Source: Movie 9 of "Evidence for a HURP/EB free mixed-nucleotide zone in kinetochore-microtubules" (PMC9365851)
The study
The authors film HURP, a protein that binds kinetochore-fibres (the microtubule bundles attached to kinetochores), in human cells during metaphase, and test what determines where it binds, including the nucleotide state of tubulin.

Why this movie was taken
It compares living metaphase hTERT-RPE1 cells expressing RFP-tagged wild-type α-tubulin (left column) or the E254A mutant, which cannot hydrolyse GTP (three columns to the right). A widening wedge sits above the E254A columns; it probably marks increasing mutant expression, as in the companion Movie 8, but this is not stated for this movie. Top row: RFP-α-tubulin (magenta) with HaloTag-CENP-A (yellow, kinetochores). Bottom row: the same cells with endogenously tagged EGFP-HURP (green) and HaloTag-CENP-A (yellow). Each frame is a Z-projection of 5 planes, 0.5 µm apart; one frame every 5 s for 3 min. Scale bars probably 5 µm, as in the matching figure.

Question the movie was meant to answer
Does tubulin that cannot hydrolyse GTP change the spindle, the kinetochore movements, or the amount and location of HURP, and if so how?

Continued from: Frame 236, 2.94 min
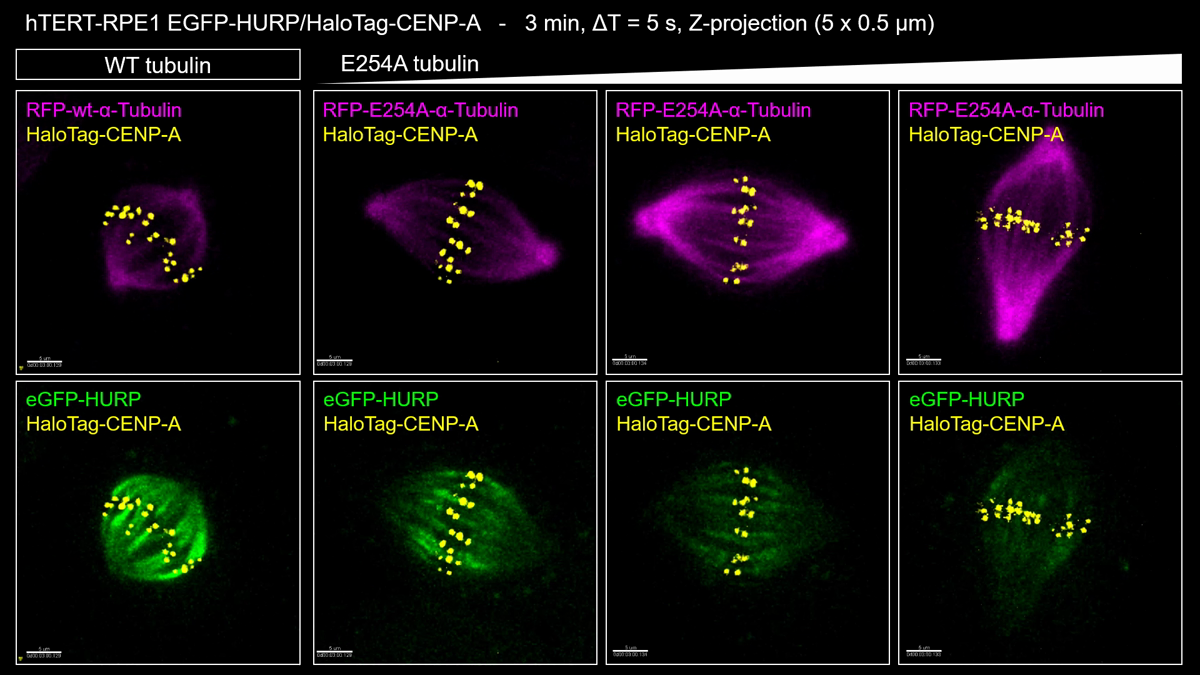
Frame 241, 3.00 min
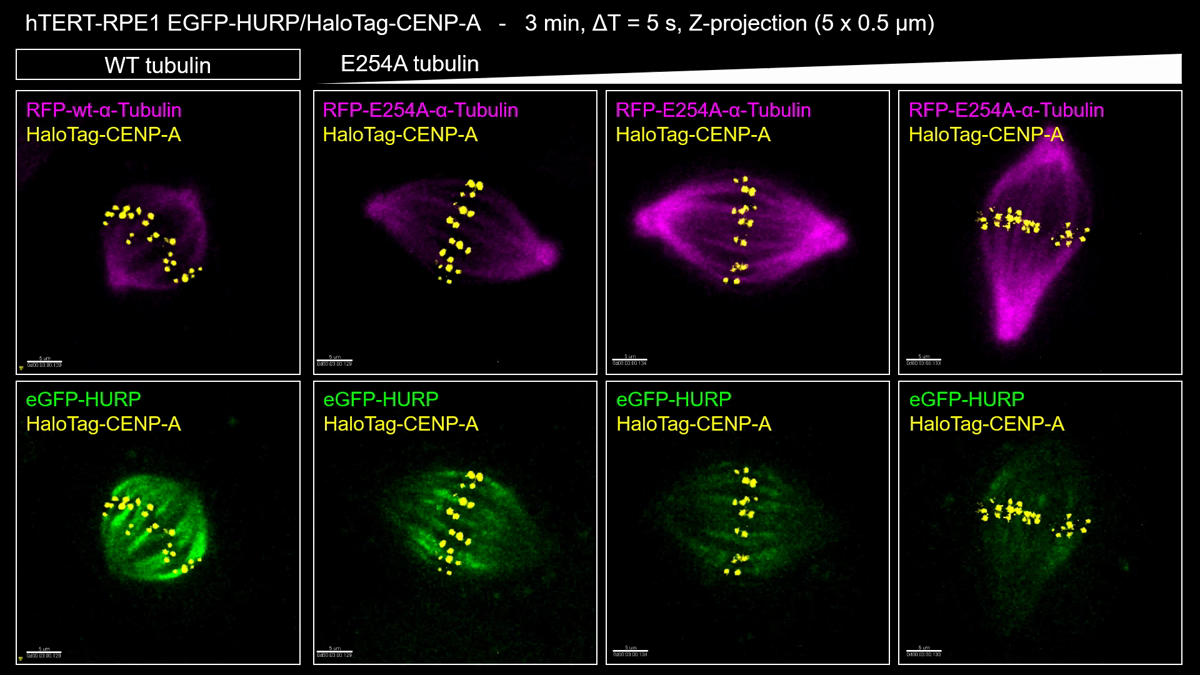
The spindles show no new behaviour here: the panel clocks stay at about 180 s and every CENP-A spot and HURP streak keeps its place, so the last image is simply being held. This stillness therefore adds no evidence for damped kinetochores.

Taken over the whole movie, wild-type kinetochores reverse about every 40 s, and HURP follows them. Next to a kinetochore moving poleward, where the fibre is shrinking, HURP is about a quarter brighter than next to one moving away, where the fibre is growing. HURP farther along the fibre does not differ. A fresh, GTP-rich stretch at the growing end that HURP avoids would explain this. In the mutants the same difference is not resolved.

What stands is that E254A cells still build bipolar, aligned but longer spindles, and that the two with most mutant tubulin have little HURP and quiet kinetochores. A GTP-like lattice that binds HURP poorly and rarely shrinks would probably account for this, but that needs measurements across many cells.

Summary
In metaphase, k-fibres hold sister kinetochores (CENP-A) between two poles, and plus-end growth and shrinkage can reposition them. E254A tubulin should leave GTP unhydrolysed, making microtubules more GTP-like and stable. At 0.00 min all four spindles are bipolar with aligned kinetochores. The wild-type spindle is compact (about 17 µm) and richly coated with HURP. The E254A spindles are 25-28 µm long, and their HURP falls along the wedge. Wild-type kinetochores oscillate, reversing about every 40 s; their CENP-A groups loosen by 0.66 min, tighten by 1.80 min, then loosen and bend again. The lowest-E254A plate becomes stepped by 1.04 min, closes, steps again at 2.55 min and closes by 2.94 min. The other two mutants make only small local adjustments, probably because their plus ends rarely shrink. One exception is the last mutant's smaller group, which slides about half a micrometre toward one pole by 1.80 min and back by about 2.2 min. Spindle lengths and the HURP ranking persist, and no cell enters anaphase. RFP and the off-spindle HURP-channel spots dim together, so gradual fading probably includes bleaching. The 3.00 min image repeats the last timepoint.

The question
The movie answers partly. E254A cells align kinetochores on spindles 1.5-1.7 times longer (0.00 min), and their lengths hold. Kinetochore movement falls from wild type to mutants: over 20 s, kinetochores shift along the axis by about 0.9 µm in wild type, 0.5 µm in the lowest mutant and 0.2-0.3 µm in the other two, where it hardly exceeds sideways jitter. HURP is reduced in all three mutants, even the lowest, whose RFP resembles the wild type's. Its location stays chromosome-centred: in every cell it falls to half within 6-7 µm of the plate, which leaves the poles of the longer spindles bare. Scarce HURP fits poor binding to a GTP-like lattice, but RFP does not measure microtubule number, and HURP binding is also reported to vary with fibre length (PMC11549086). There is one cell per level, the wedge is unexplained, and total HURP was not measured, so cause and a dose relationship remain unproven.

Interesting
1. In wild type, HURP beside the kinetochore is about a quarter brighter when that kinetochore moves poleward than when it moves away; no such difference is resolved in the mutants. HURP may avoid fresh GTP-rich lattice at growing ends. I am fairly sure of the wild-type difference, in one cell; the cause is a guess. Image HURP with an EB protein on tracked k-fibres in many cells.

2. Long spindles and low HURP go together, so length alone could lower HURP. The middle and last mutants, similar in RFP, also differ modestly in HURP. Compare E254A cells with wild-type cells whose spindles are lengthened another way, measuring total HURP and both tubulins.

3. Sisters in the two quiet mutants stay about 1.2 µm apart, against a median of 1.04 µm reported for RPE1 (PMC12935310). Their k-fibres may sustain tension without frequent switching, or poleward flux may have slowed. The quiet is clear, tension a guess. Track pairs in 3D, compare with nocodazole-relaxed sisters, and photoactivate tubulin to measure flux. Restoring HURP would test whether its loss contributes.

4. One pole of the last mutant is broader and richer in tubulin throughout. Stabilised microtubules may accumulate unequally, but tilt or incomplete sampling could look the same, so confidence is low. Image whole spindles with centrosome and minus-end markers.

